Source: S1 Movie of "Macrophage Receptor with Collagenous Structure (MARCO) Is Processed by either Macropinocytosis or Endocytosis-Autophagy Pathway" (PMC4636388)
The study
MARCO is a plasma membrane receptor with which macrophages recognise un-opsonized particles, such as silica, soot or polystyrene beads. What becomes of the protein in the cell had not been reported. The authors stably express GFP-tagged mouse MARCO in CHO-K1 (Chinese hamster ovary) cells and follow it under different culture conditions.

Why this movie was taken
It is part of the basic description of the living GFP-MARCO-CHO cells; no drug or added particles are mentioned. The related figure used F12 complete medium. Green is GFP-MARCO, the only marker. Single-panel confocal time-lapse (x-y-t mode) in a glass-bottom dish, in an incubation chamber on the microscope. The printed clock runs from about 2 to 48 min. The caption says one frame every 5 min, but the clock and the roughly 52 distinct frames fit about 1 min, the interval given for the related figure. Playback is 3 frames per second. Scale bar 25 µm.

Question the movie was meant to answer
Where is GFP-MARCO in these cells, and how do its distribution and the cell surface change over time?

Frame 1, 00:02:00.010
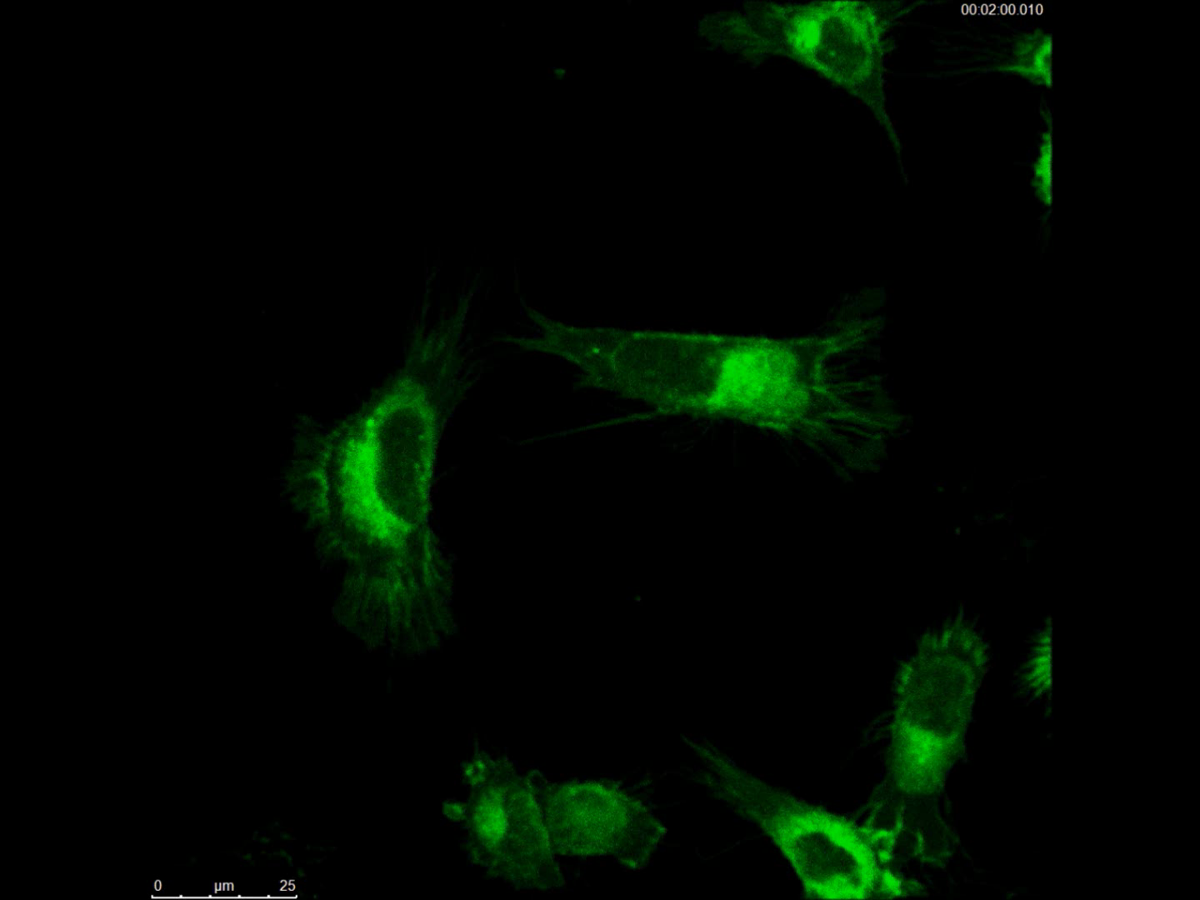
These CHO cells make a macrophage receptor they do not normally use, so the movie asks how MARCO is distributed and moves in a living cell without added particles. MARCO is a trimeric, single-pass membrane protein. From general knowledge of such proteins, it is made in the ER, processed in the Golgi and delivered to the plasma membrane, where its long collagen-like stalk and SRCR domain face outward to bind particles. Endocytosis, recycling or shedding could then remove it from the surface.

At the start, the cells hold GFP-MARCO in two main places. A large pool sits beside the nucleus, which is itself dim; this is probably Golgi, ER and perhaps recycling endosomes, though no organelle marker confirms it. A faint rim around some nuclei fits ER continuous with the nuclear envelope, and a few puncta could be transport vesicles or endosomes. The rest outlines the cell edge and extends into fan-like fringes with radial ribs and slender processes, as expected for a receptor in the membrane covering actin-rich protrusions. The elongated central cell has a broad, ribbed fan at one end and narrow tapered extensions at the other, suggesting polarity. Whether those tapers are retracting tails or growing protrusions needs later frames.

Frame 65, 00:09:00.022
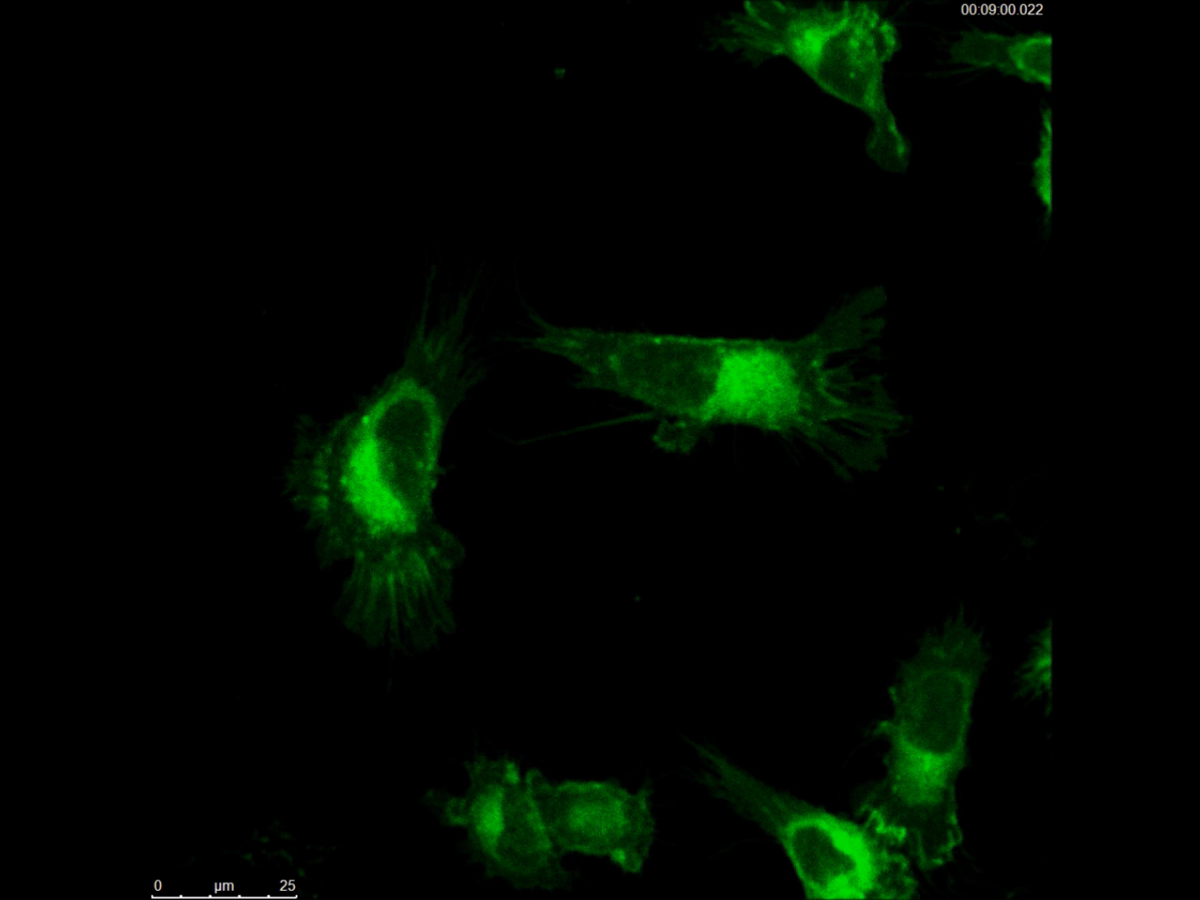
The cells are remodelling their surface within minutes while their bodies barely move, and GFP-MARCO travels with the membrane that is pushed out. The central cell opens a new protrusion on its flank: until 5 min only faint fibres lie there, at 6 min a thin, dim sheet covers them, by 7 min it reaches about 7 µm from the body, and from 8 min it curls into a shorter fold with a brighter rim. That sequence fits a lamellipodium, probably driven by Arp2/3 actin branching, that adheres poorly and folds back as a ruffle. The brighter rim may simply be doubled membrane rather than concentrated receptor.

The upper cell's slender process broadens at its tip into a paddle after about 5 min, so this taper is not just a passively retracting tail; it can still form a new protrusion. The central cell's tapers hardly change, leaving their role open. The smaller paired cells keep ruffling at their free edges.

The juxtanuclear pools keep their size and brightness, so existing surface receptor could supply these protrusions without an obvious large release from inside.

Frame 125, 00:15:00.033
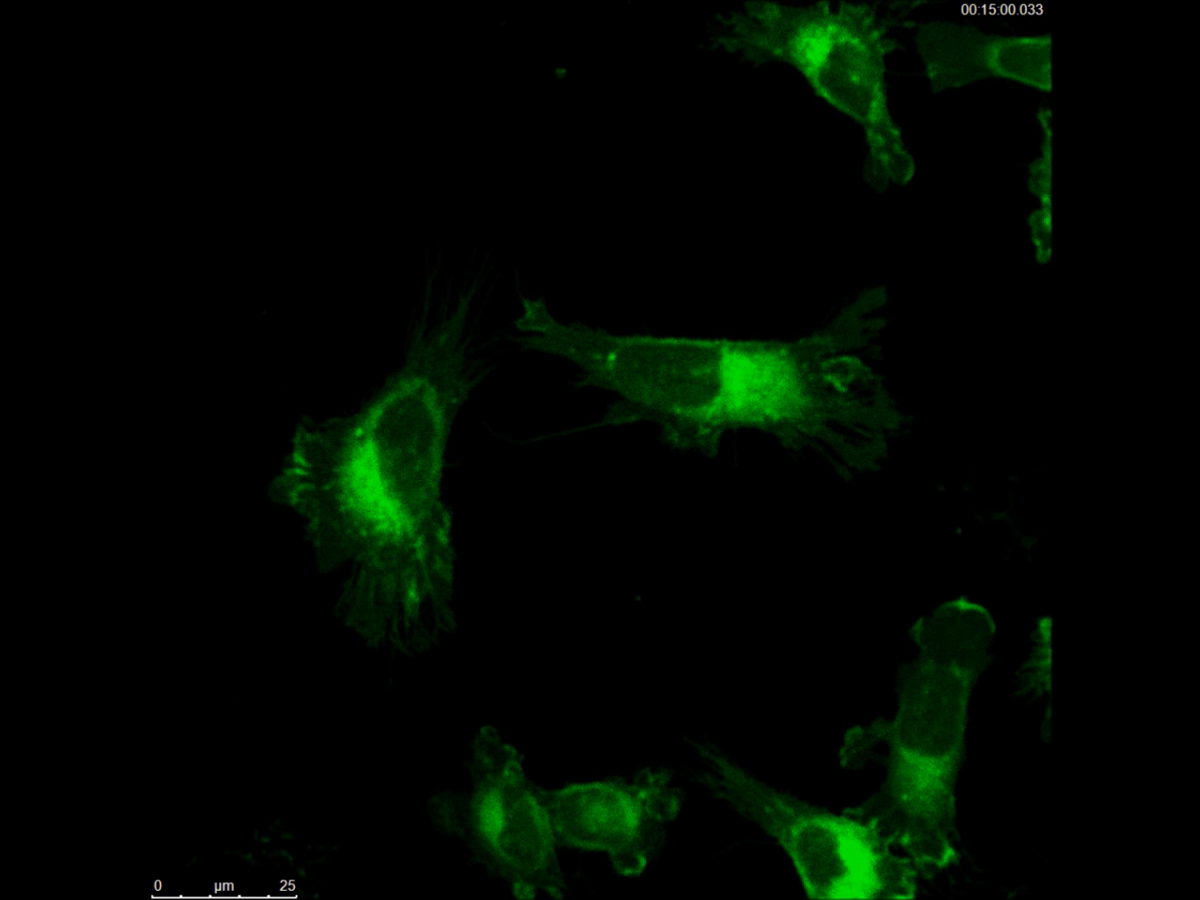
The cells now run repeated cycles of spreading and folding, and GFP-MARCO stays in the membrane throughout. The lower cell with the ribbed end spreads a smooth, faint lamellipodium there between 11 and 14 min, and by 15 min its front carries a bright rim. The upper cell's paddle widens, gains a bright margin and then crumples. Both fit actin-driven sheets that lift and fold, so the brightness probably reflects stacked membrane.

The left cell also ruffles away from its edge: a closed loop about 8 µm long appears within its fan at 12 min, narrows, and leaves a short streak by 15 min, while the central cell's fan forms a similar loop. These resemble circular dorsal ruffles. They could close into macropinosomes and internalise receptor, but no vesicle is seen leaving them.

One of the central cell's tapers now flares at its tip, so it too can protrude. MARCO expression has been reported to promote such protrusions, but without untransfected cells this movie cannot test that.

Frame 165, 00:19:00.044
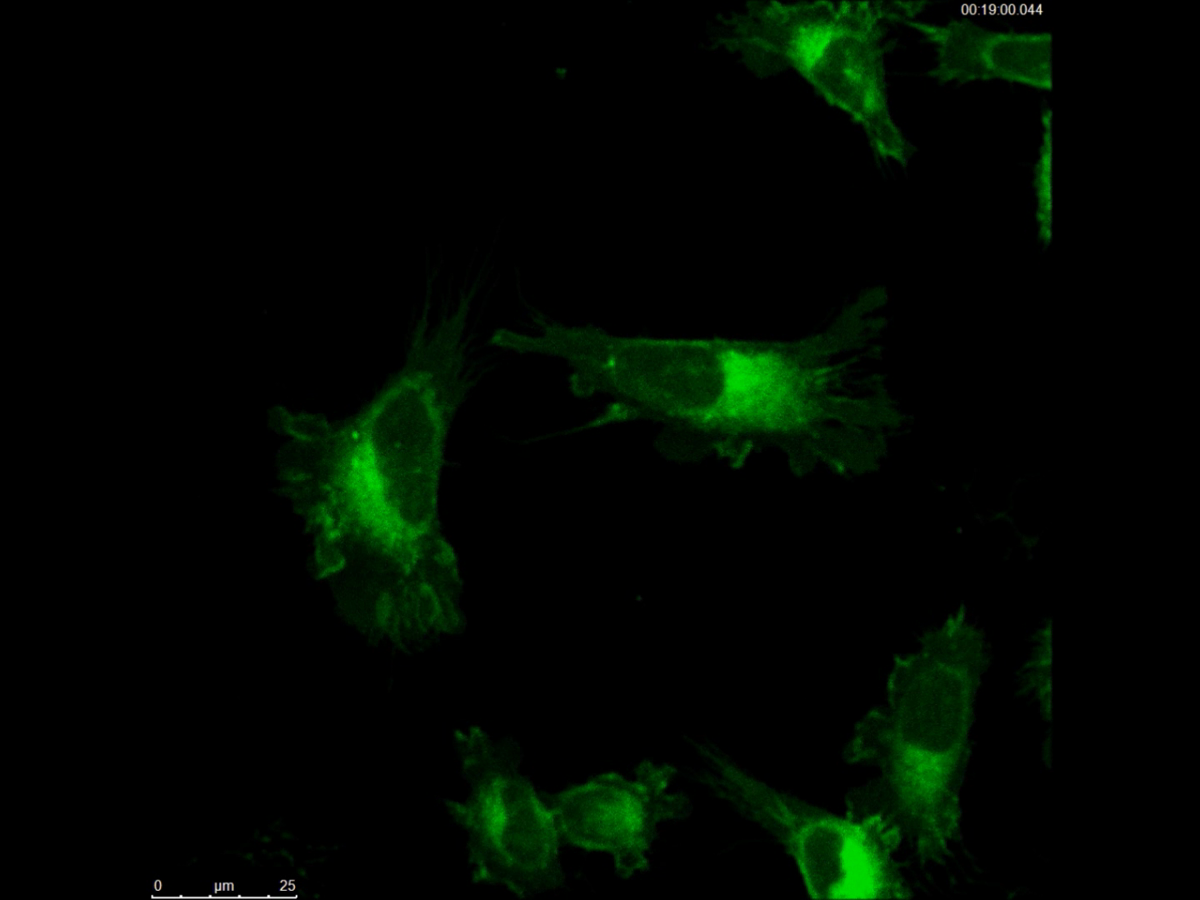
The cells now remake their edges faster, folding sheets back and starting new ones, so each lamellipodium lasts only minutes. The central cell newly covers about 65 µm² per minute, against about 25 in the first 7 min, and the left cell rises similarly; the footage does not show why. In the left cell, faint sheets spread from the flank by 17 min, their margins brighten and curl, and by 19 min they have moved inward and crumpled into lumps beside the body. This fits ruffles carried rearward by actin flow. The neighbouring fan loses most of its ribs and becomes a smooth sheet containing oval folds.

The central cell's loop shrinks to a compact spot by 17 min and has faded by 19 min. That strengthens the circular-ruffle reading, but simple collapse remains possible because no vesicle can be followed inward. Its flared taper loses the flare while a blunt process pushes out several micrometres beside it, and a new sheet opens on its lower flank.

The upper cell's paddle and the lower-right cell's rimmed sheet shrink to spiky ends, probably retraction fibres or filopodia still carrying MARCO. The left cell's juxtanuclear pool loosens and dims by about a tenth while its whole signal hardly changes. Flattening of the body as the cell spreads would explain this better than bleaching, though receptor leaving the pool is not excluded.

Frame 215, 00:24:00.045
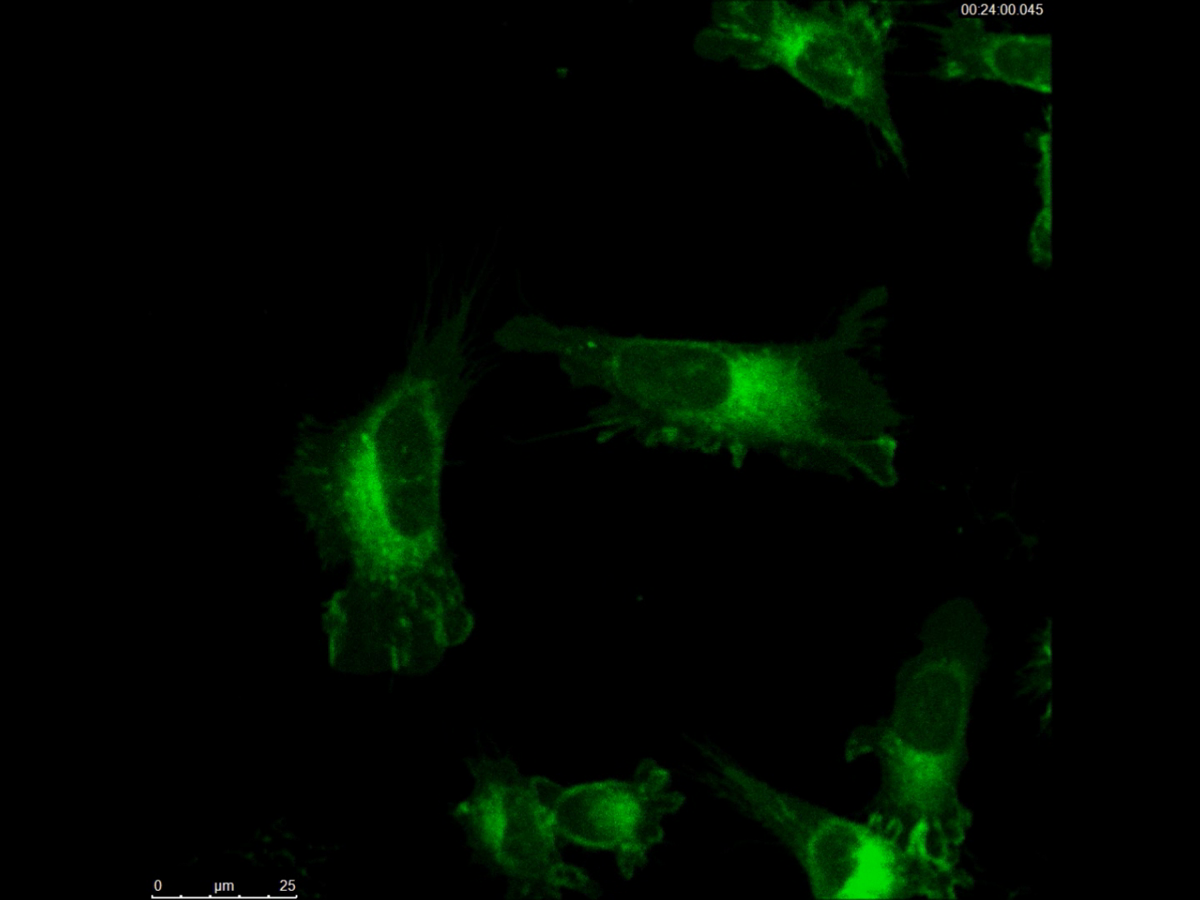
The left cell now gains ground at one end: its sheet keeps folding, yet its front finishes roughly 4 to 5 µm farther out. By 20 min the oval folds have largely given way to a smooth, faint lamellipodium. Bright folds appear at its rim by 21 min, and at 22 min some lie behind a new, faint margin. This suggests that actin polymerisation restarts ahead of the folds and that some of the new sheet adheres. The previous note's "only minutes" therefore fits individual folds better than the protruding region.

The central cell's ribbed fan fills in as a smoother sheet, its blunt process flares into a paddle by 24 min, and its lower-flank sheet crumples. The lower-right cell's spiky end re-spreads into a smooth lobe while its opposite end ruffles strongly, so the spikes marked a pause. The upper cell's process thins to a point.

In one of the smaller paired cells the internal pool has been drawing, since about 14 min, to the side away from its partner, where its ruffles are concentrated. This could be polarisation, with Golgi or endosomes moving behind the active edge, although a body turning through the optical plane would look similar.

GFP-MARCO is dim in flat sheets and bright in folds, still consistent with stacked membrane.

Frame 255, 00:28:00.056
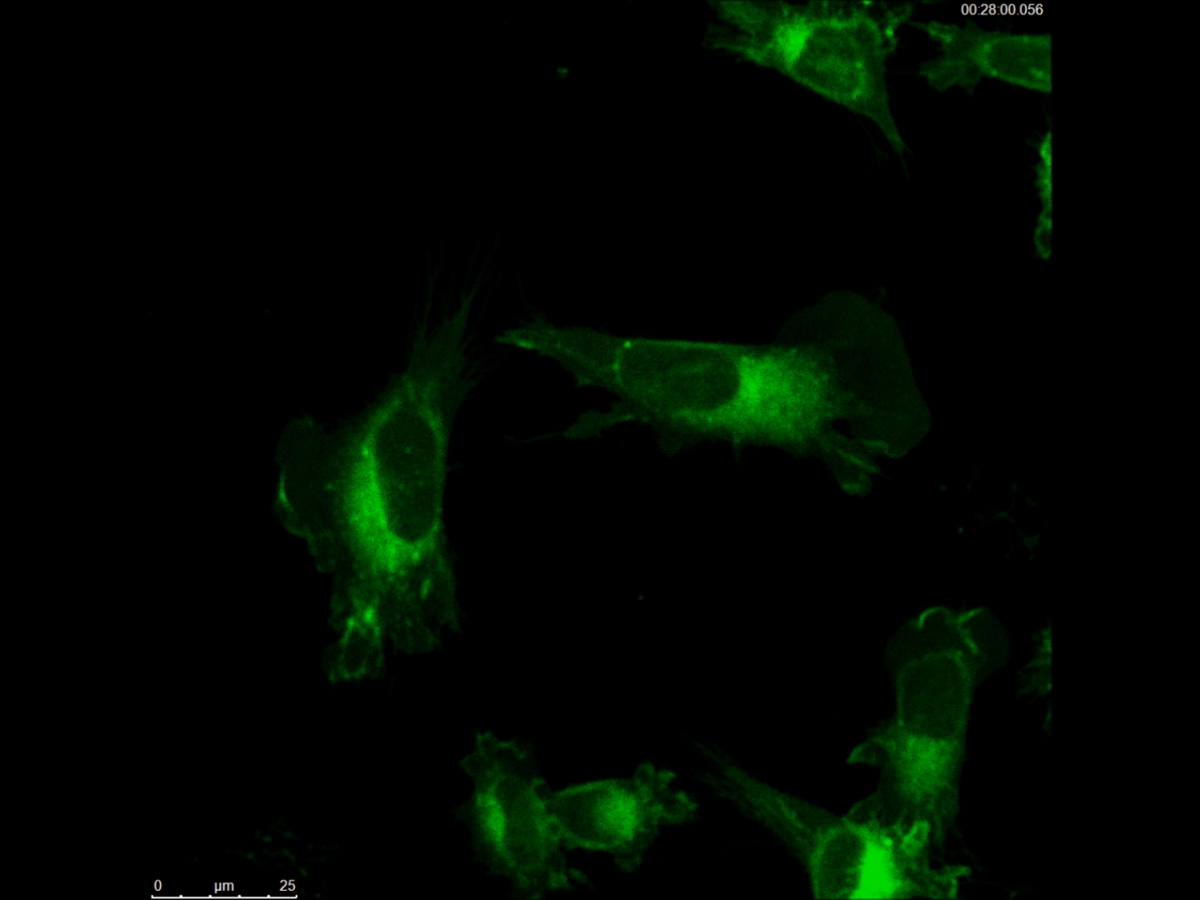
The central cell is becoming more clearly polarised. Its ribbed fan fills in as a broad, smooth lamellipodium that advances about 5 µm, roughly two-thirds of it by 26 min, slows by 28 min, and from 26 min also opens sideways beyond the body's straight border. Actin branching probably drives it, with enough adhesion to keep it flat. The nucleus and juxtanuclear GFP-MARCO pool shift about 1 µm the same way, while the paddle at the opposite end gains a bright rim and collapses to a point. This suggests the start of migration with the pool ahead of the nucleus. Most of the small ruffles along the lower flank disappear.

The pool also loosens, its densest part dimming by about a tenth as the cell's footprint grows by about a tenth. The whole cell's signal falls only slightly, so bleaching explains little of this. A flattening body fits, but some receptor moving outward is possible.

The left cell instead loses most of its broad front: it narrows, leaving a folded loop beside a ribbed, partly withdrawn edge, so the earlier gain was largely temporary. Its flank opens a smooth sheet by 27 min that curls at the rim by 28 min. The lower-right cell's lobe widens and then folds too.

The large new sheet is very dim, so this expansion does not visibly concentrate MARCO at the leading edge.

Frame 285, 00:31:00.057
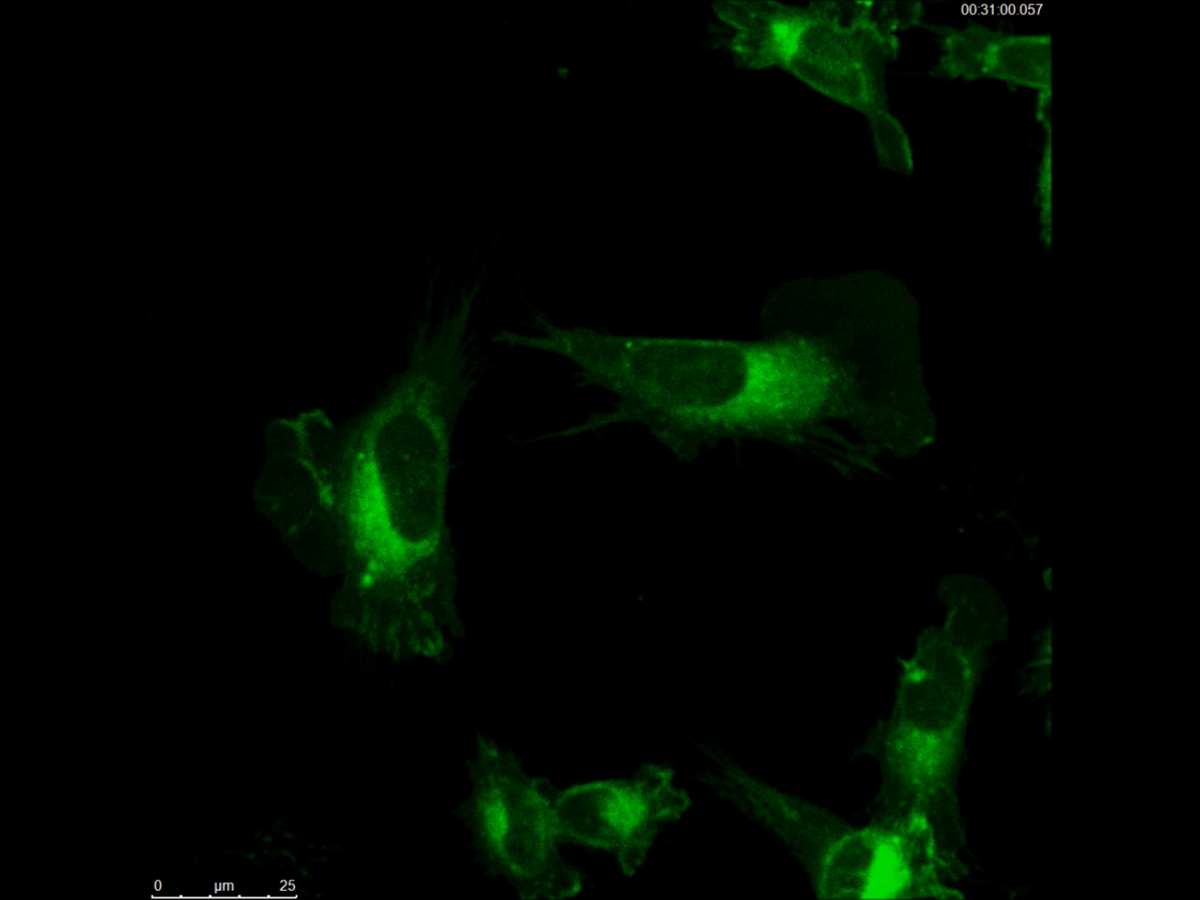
The left cell gives the clearest hint so far that folding could carry MARCO inward. Its folded loop collapses into lumps by 29 min and a compact bright body by 30 min. By 31 min only smaller spots remain, beside the juxtanuclear pool and about 6 µm inward from the loop's inner end. Macropinosome formation would fit, but so would a ruffle swept back by actin flow, since no hollow vesicle is resolved and fading could mean dispersal or leaving focus. Thin fibres remain where the edge withdrew.

The cell's flank sheet curls and moves back by 30 min, then a faint lamellipodium spreads about 4 µm beyond its former edge, in front of the folds. The lower-right cell similarly extends a lobe while its folds compact beside the nucleus, supporting repeated actin restarts.

The central cell's lamellipodium now widens sideways more than it advances. Smaller protrusions thin, but the rear tip stays anchored, so polarity sharpens without whole-cell migration. The upper cell's pointed process re-forms a paddle.

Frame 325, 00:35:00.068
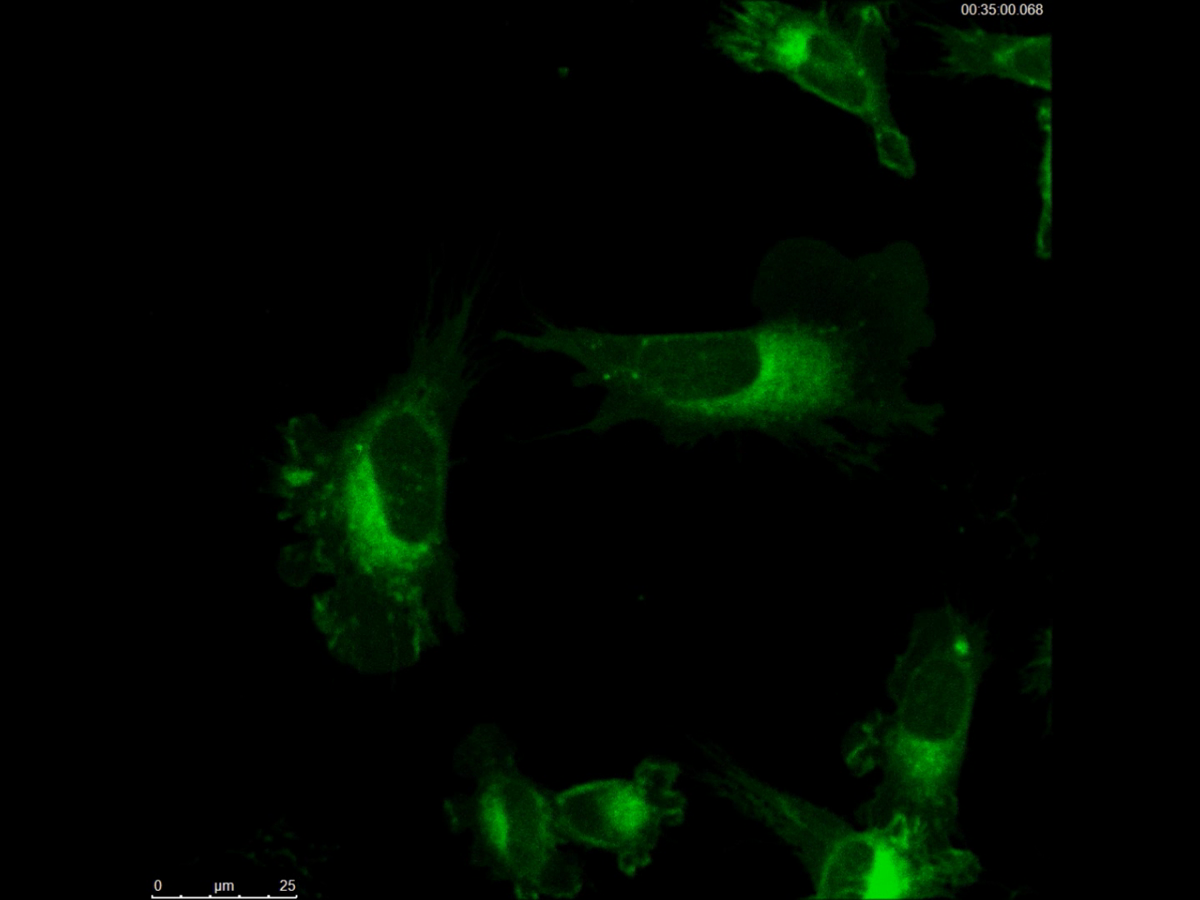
The lower-right cell gives the clearest circular-ruffle sequence so far. A ring forms at the base of its smooth lobe at 32 min, and the lobe collapses to spikes by 33 min, leaving a sharp ring about 5 to 6 µm across. By 34 min the ring is a compact, GFP-MARCO-bright body about 3 µm wide. At 35 min that body persists within a newly spread sheet. This fits actin-driven closure, possibly into a macropinosome, although a tightly folded ruffle would look similar. The body moves only about 1 µm inward, so uptake is unproven. The left cell's earlier candidate spots have faded without a traceable route inside.

The central cell's lamellipodium turns sideways: its lateral margin advances about 5 µm and splits into two lobes, while its lower front withdraws, leaving a narrow process. The nucleus edges forward, but the rear tip stays anchored.

The left cell's flank crumples and retreats as its ribbed end re-spreads smoothly, so protrusion shifts within the cell.

